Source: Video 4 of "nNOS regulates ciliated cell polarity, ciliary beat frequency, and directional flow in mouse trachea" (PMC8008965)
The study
The authors cut open and flatten freshly dissected mouse tracheas, film the living ciliated surface by high-speed fluorescence microscopy, and test what nitric oxide, the neuronal nitric oxide synthase nNOS and downstream signals do in these cells.

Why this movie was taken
Soluble guanylate cyclase is an enzyme that nitric oxide activates to make cGMP. ODQ inhibits it. Two wild-type preparations are shown side by side: left, untreated ("wt"); right, with ODQ ("wt+ODQ"; the text gives 30 min of treatment for the matching figure). Cilia are stained live with fluorescent wheat germ agglutinin (green), so green patches are ciliated cells. Red dots are 0.2 µm fluorescent beads added to the medium to show fluid movement. The two panels show different fields. The clock in each panel runs from 00:00 to 06:36 sec, probably seconds and hundredths, so about 6.4 s. Scale bars 10 µm.

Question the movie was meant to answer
Does blocking soluble guanylate cyclase affect how cilia beat and how beads move over the tracheal surface, and if so, how?

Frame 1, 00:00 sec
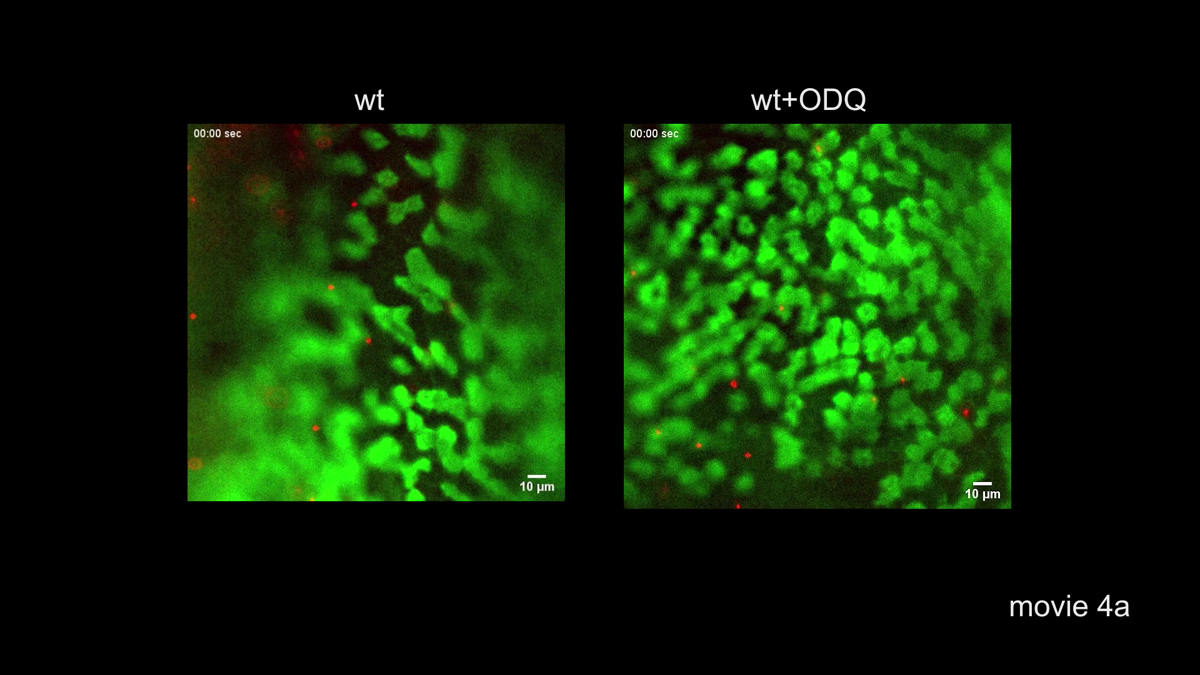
The mouse tracheal lining is a mosaic in which multiciliated cells, their cilia marked by wheat germ agglutinin binding to surface sugars, stand singly or in short joined clusters. The unlabelled gaps are probably the tops of non-ciliated cells, mostly secretory. In the living airway, each multiciliated cell carries a few hundred motile cilia, whose dynein motors bend them in asymmetric strokes; aligned beating across cells drives fluid and mucus toward the larynx.

In airway cells studied elsewhere, nitric oxide activates soluble guanylate cyclase, and the resulting cGMP can raise beat frequency through protein kinase G. ODQ oxidises the cyclase's haem, so nitric oxide can no longer stimulate it. Because no nitric oxide donor is mentioned, the comparison probably asks whether the tissue's own cGMP signalling sustains beating and transport.

Both epithelia still carry abundant ciliated cells, so ODQ has not grossly stripped the cilia. More cells look sharp in the treated field, but the fields differ and the untreated tissue curves out of focus, so this is no evidence of a drug effect on cell density. Beads lie over both surfaces, some blurred into rings above or below the focal plane in the untreated one. A single frame cannot show beating or flow; bead displacement must reveal it.

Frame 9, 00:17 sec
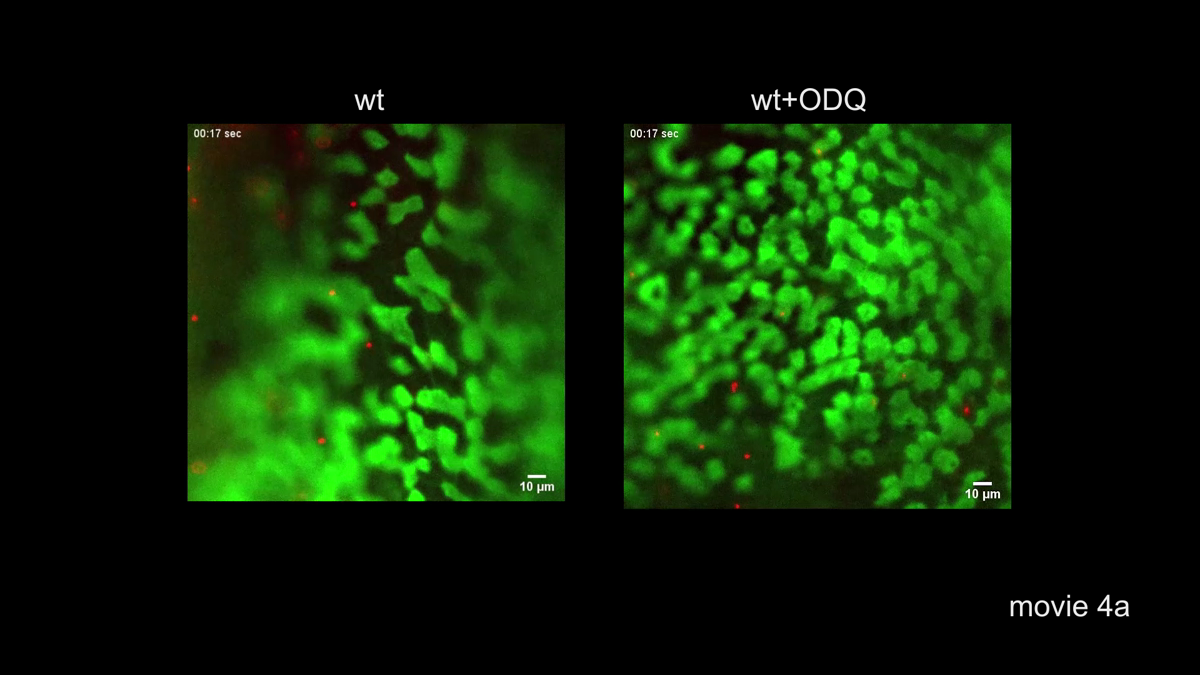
Cilia on the untreated epithelium are already beating fast. The in-focus ciliated cells brighten and dim two or three times in this interval, a beat about every 6 to 7 clock counts; with only about three frames per beat, the true rate could be higher. The fluid above moves with them: the fastest bead goes about 7 to 8 µm, others roughly 2 to 3 µm in broadly the same direction, and a few stay put, perhaps stuck to cells or mucus.

On the ODQ-treated epithelium the cilia also move, but so slowly that most patches do not finish one beat. One bead over a ciliated patch swings about 5 µm out and most of the way back by 00:17, as if carried by the cilia beneath it. Most other mobile beads drift only about 1 to 2 µm, with broadly shared headings, so transport has direction but little speed.

Slower beating fits a loss of cGMP support, though the tissues are different preparations. Ciliated cells stay in place in both.

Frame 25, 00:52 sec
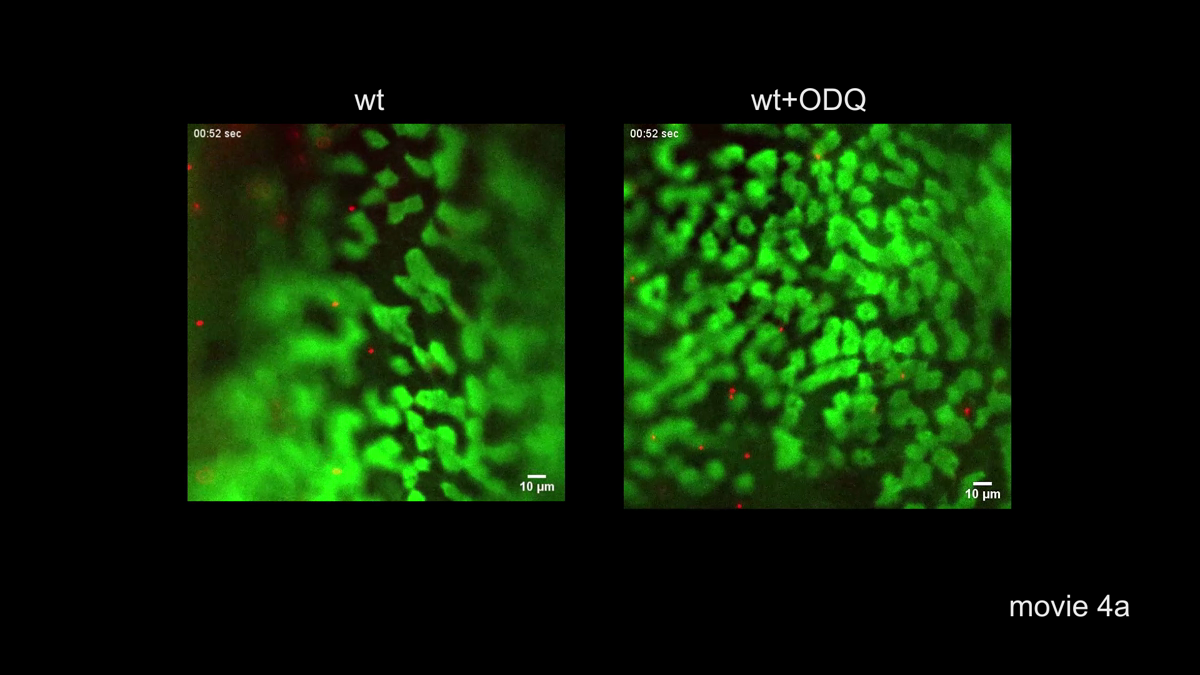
Cilia on the untreated epithelium keep beating about every 6 to 7 clock counts, and their beads hold one heading. The fastest bead covers about 19 µm in steady steps, most others about 3 to 6 µm. A shared heading at such different speeds fits fluid shear, with beads at different heights or partly held by mucus.

The ODQ-treated cilia beat far more slowly, typically once in about 35 to 40 counts, so the interval holds only about one beat of a typical patch. The bead riding on a ciliated patch swings out again at about 00:47, some 37 counts after its last peak, and the patch beneath it changes with it. Fluid still moves: one bead travels about 8 µm, another about 4 µm and several 2 to 3 µm, mostly the same way. The bright clump begins to separate into two beads, and both drift downstream rather than staying tethered.

Residual, slowed beating with directional transport is what partial loss of cGMP support would produce, but one preparation cannot prove the cause.

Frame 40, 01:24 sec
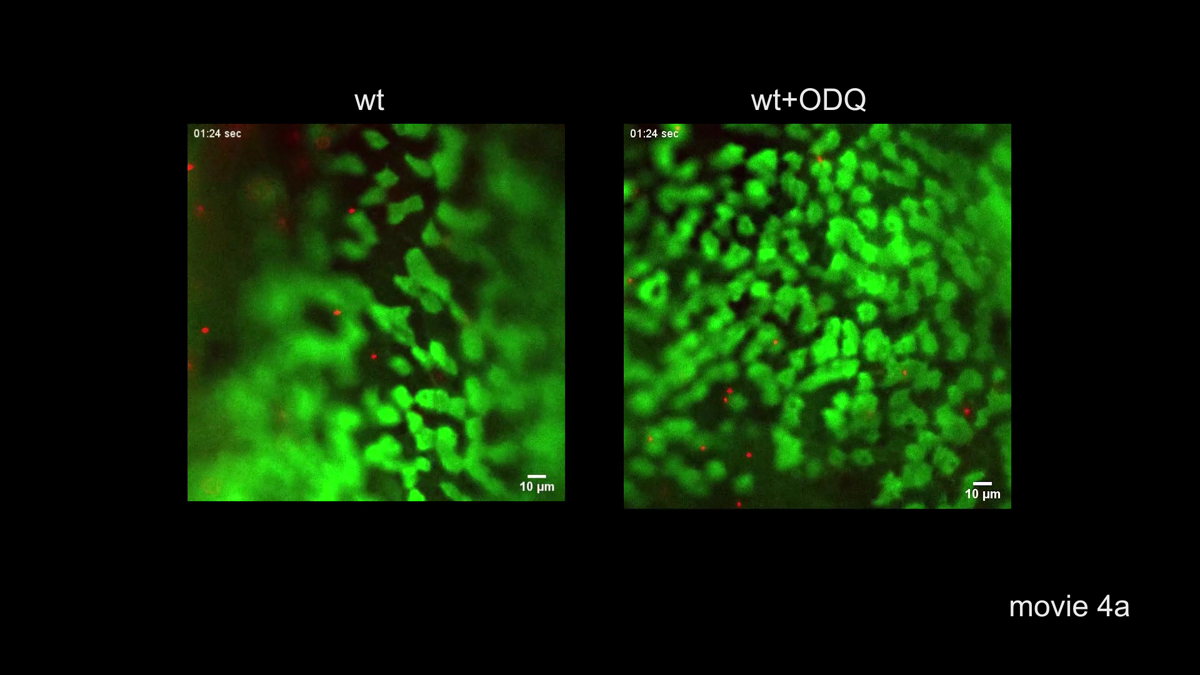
Cilia on the untreated epithelium keep their fast beat and carry the stream at an even pace: most mobile beads advance about 3 to 5 µm, two fainter ones about 7 µm, and the fast bead has left the field downstream. A few barely advance, as expected if held by cells or mucus.

On the ODQ-treated epithelium, slow beating still moves fluid. One bead travels about 7 µm and most others 1.5 to 4 µm downstream, in broadly shared directions that diffusion would not give. The bead riding on its ciliated patch swings back after 00:47 and out again at about 01:22, again near 36 counts per cycle. That repeat shows a ciliary beat rather than random motion. The two beads of the former clump separate further, each still drifting downstream.

The clock rolls over at 60, so its counts may be sixtieths or hundredths of a second. On the first reading the untreated beat is about 9 per second and the riding bead cycles about 1.7 times per second. The slowing does not depend on the unit.

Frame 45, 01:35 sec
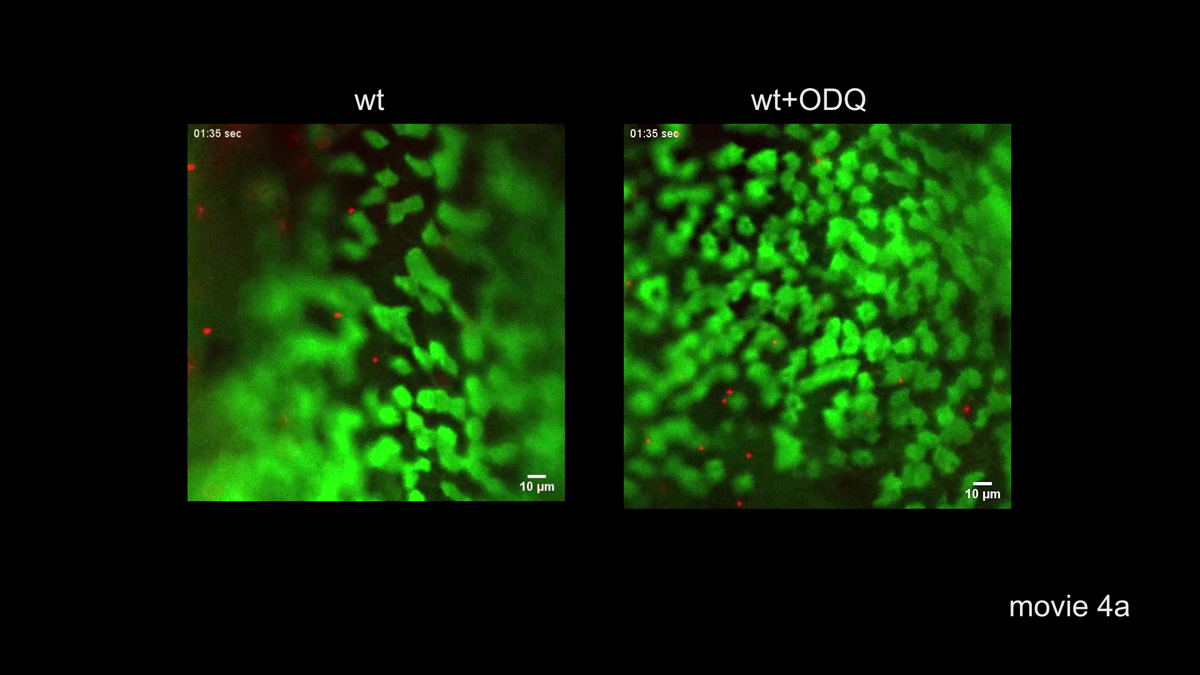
Cilia on the ODQ-treated epithelium make only a fraction of a beat in this short interval, and one bead shows it. Riding on a ciliated patch, it returns about 4 to 5 µm downstream from its 01:22 peak and then rests. The swing and pause repeat what it did in earlier cycles, so this is one slow stroke, not a surge of flow. Beads free of the patch drift about 1 to 2 µm or less, mostly downstream.

The untreated cilia complete one or two beats in the same time, and their beads keep the shared heading, most advancing about 1 to 3 µm with one or two almost still. Per unit time the untreated stream is somewhat faster, but the ranges overlap.

A single swing must not be counted as transport: the riding bead moves quickly within a stroke yet gains no ground over a cycle. Reduced transport with slow beating therefore remains the better reading. Ciliated cells hold their places.

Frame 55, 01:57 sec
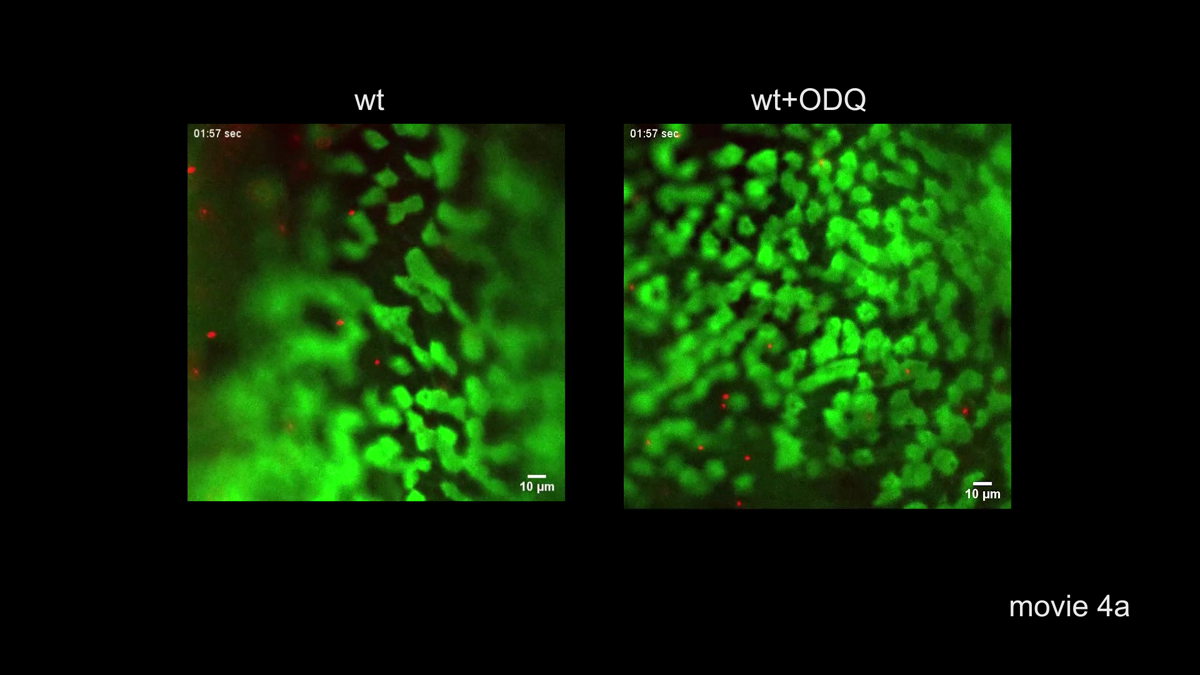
The slow ciliary beat on the ODQ-treated epithelium explains why some motion runs against the flow. The bead riding on a ciliated patch waits near its downstream limit until about 01:46, then is carried about 5 to 6 µm back upstream by 01:59. It rests downstream for most of each cycle, much as a cilium might pause after its effective stroke. That reading is a guess, because one bead cannot show the stroke's shape.

Free beads on this tissue do not conflict. They drift together downstream: one covers about 3 µm, and the two beads of the former clump each move about 3 µm rather than merely turning. Several others go 1 to 2 µm. Local drive is slow but still directional.

The untreated cilia beat about three times in the same interval and sustain their stream; most beads keep the shared heading and advance about 1.5 to 4 µm. The two ranges overlap here, so the clearer contrast is in the beat itself.

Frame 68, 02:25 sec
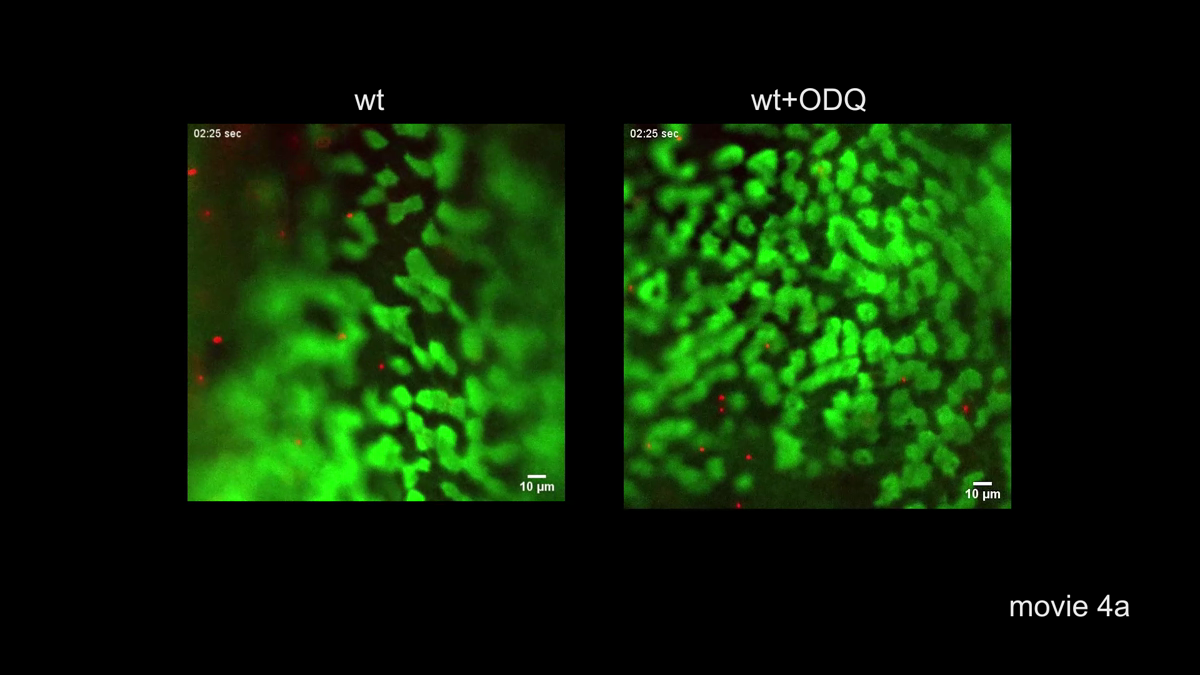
Cilia on the untreated epithelium sustain the stream with their fast beat, about four beats in this interval. Two beads near the ciliated patches cover about 8 µm, most others about 2 to 5 µm, with broadly shared headings. Such unequal speeds fit shear near a beating surface, with height or mucus contact setting each bead's pace.

On the ODQ-treated epithelium, slow strokes still repeat. The bead riding on a ciliated patch leaves its upstream limit at about 02:00, swings roughly 5 to 6 µm downstream within some 10 to 15 counts, and then rests: the same movement as in earlier cycles, and the same slow rhythm as the patch beneath it. It is a stroke rather than release from mucus.

Free beads lag behind those on the untreated tissue: one advances about 4 µm, while most move 2 µm or less, generally downstream. The two beads of the former clump continue to separate. Slower beating with slower transport is the pattern expected if cGMP supports beating.

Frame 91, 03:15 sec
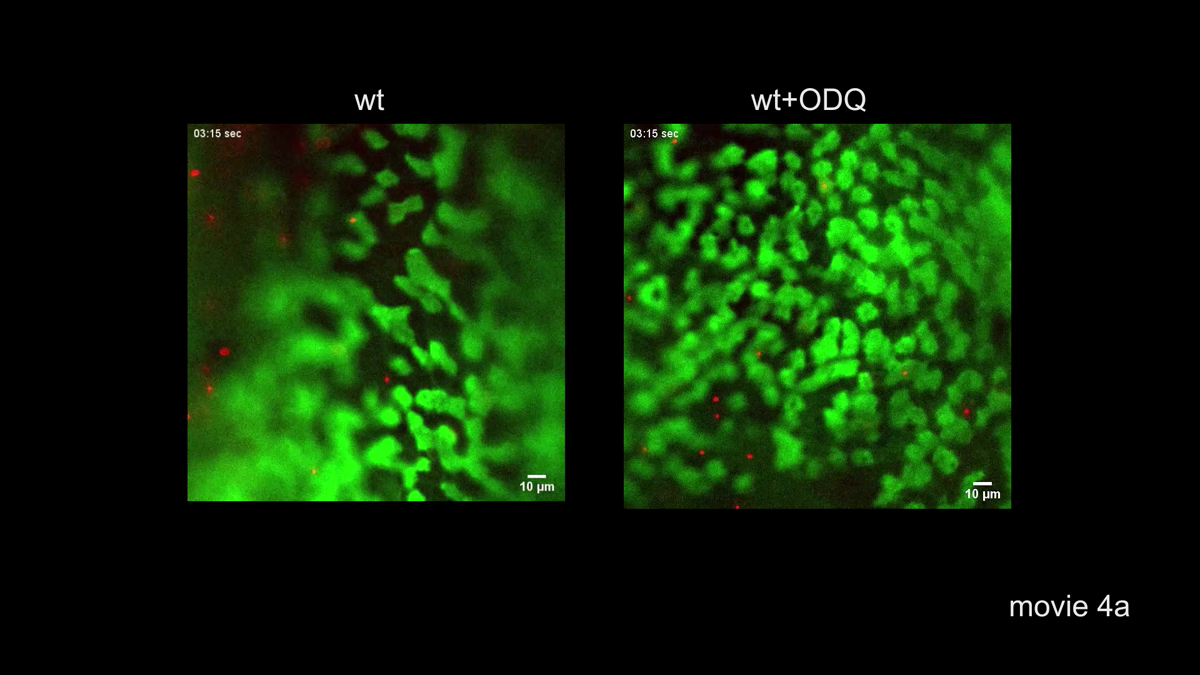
Cilia on the ODQ-treated epithelium still drive a slow, mostly aligned flow. One bead advances about 8 µm, two or three others about 5 to 7 µm and several 3 to 4 µm, with broadly similar headings. The bead riding on one ciliated patch swings upstream at about 02:35 and 03:14, returning downstream in between. Its regular cycle, near 36 to 39 counts, marks a slow ciliary beat, so a mucus tether or recirculation is not needed. Neighbouring patches run at other rates, from roughly one beat in 13 counts to one in nearly 100, which would hinder a steady wave of coordinated strokes.

The untreated cilia beat about every 6 to 7 counts, and their stream is faster: one bead covers about 18 µm, four others about 8 to 9 µm, and the rest mostly 3 to 5 µm.

Transport is reduced rather than abolished alongside slowed beating, as expected when cGMP synthesis is blocked. Bead height, adhesion and the choice of preparation still limit the conclusion.

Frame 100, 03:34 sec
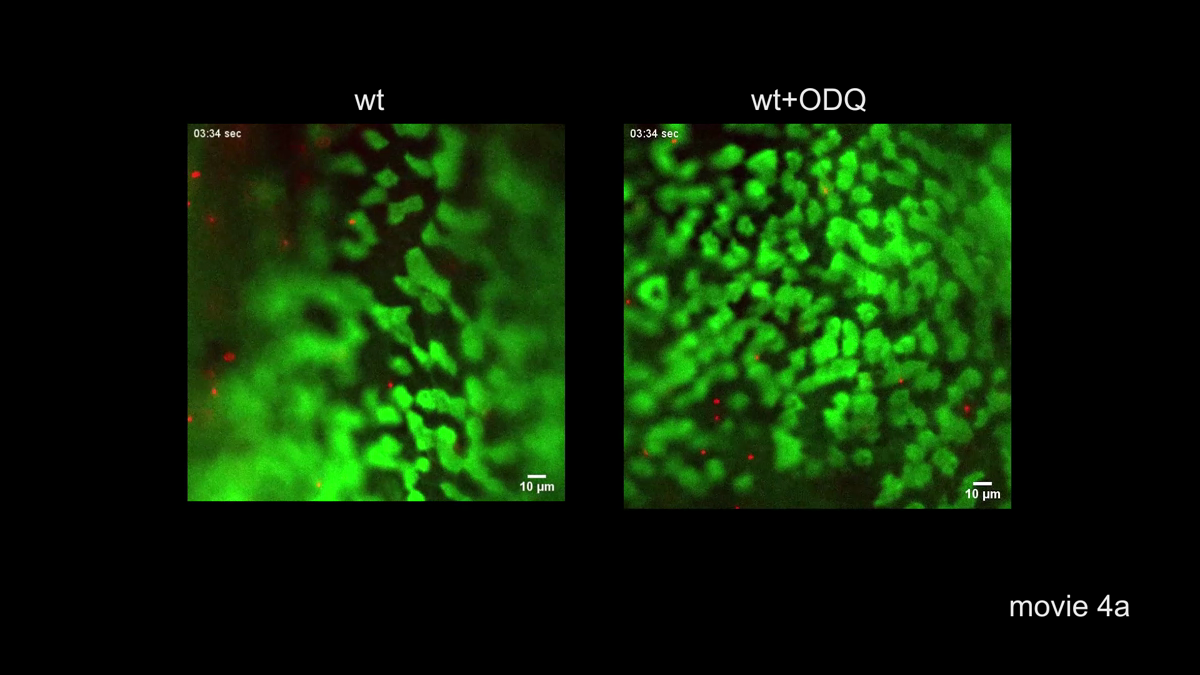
Cilia on the untreated epithelium keep the stream going, beating about three times in this interval. One bead covers about 8 µm, about five others 3 to 4 µm, with headings as before, and the rest about 1 to 2 µm, as expected if they lie in slower fluid or are held by mucus.

On the ODQ-treated epithelium, one slow stroke dominates what is seen. The bead riding on its patch swings about 4 to 5 µm downstream from its 03:14 peak by about 03:25, then rests. This is the largest move on the tissue, yet it brings no lasting transport. Free beads advance about 1 to 3 µm, mostly downstream and with shared headings, so a weak flow continues.

The treated beads cover about two thirds of the typical untreated distance, while the typical beat is five to six times slower. Both differences fit reduced cGMP support, but one preparation of each kind cannot establish it. Ciliated cells stay in place.

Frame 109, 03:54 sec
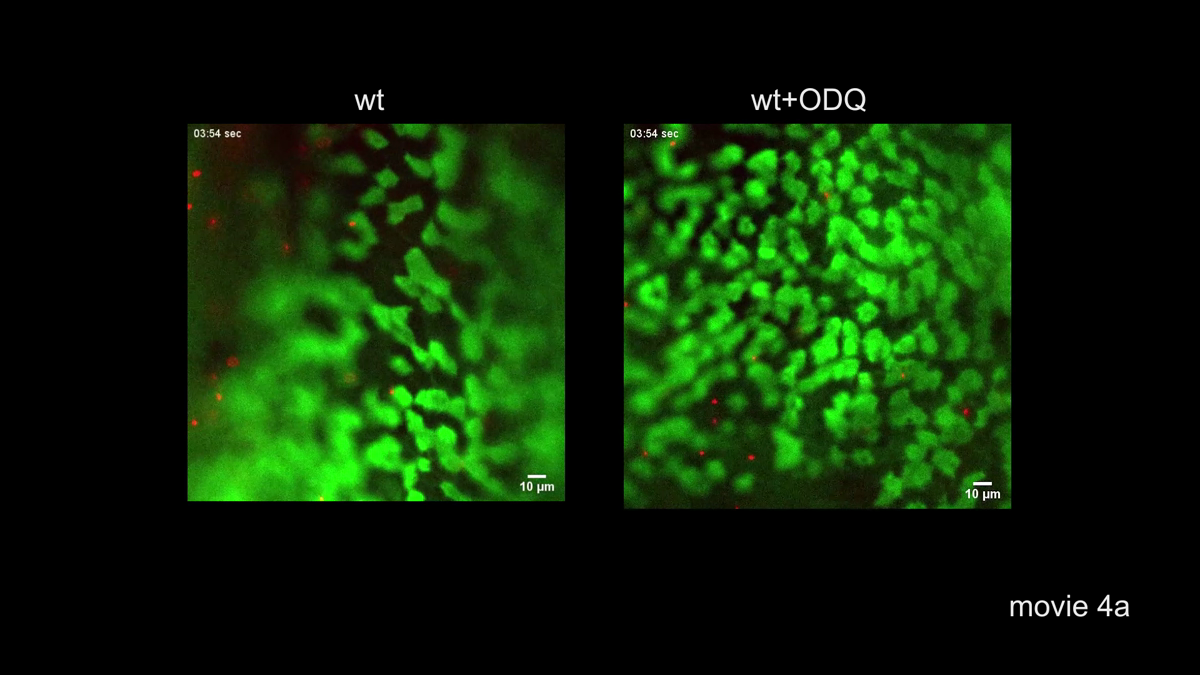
Cilia on the ODQ-treated epithelium sustain a weak, shared drift with a slow beat on top. Most free beads shift about 1 to 2.5 µm in similar directions while the ciliated cells stay put, which neither random diffusion nor tissue drift explains. The bead riding on a ciliated patch swings about 5 to 6 µm upstream, peaks near 03:49 and starts back by 03:54. The peak comes about 35 counts after the last one, so it marks the next beat of the same cilia rather than recirculation or an elastic tether. A bead clump elsewhere rocks by about 2 µm in the same place at a similar rhythm, probably held on other slowly beating cilia.

The untreated stream continues along its usual heading, with its cilia beating about three times: one bead covers about 8 µm, four others about 3 to 4 µm, and the rest 3 µm or less. The slower beads of the two tissues overlap, but the typical untreated bead moves about twice as far.

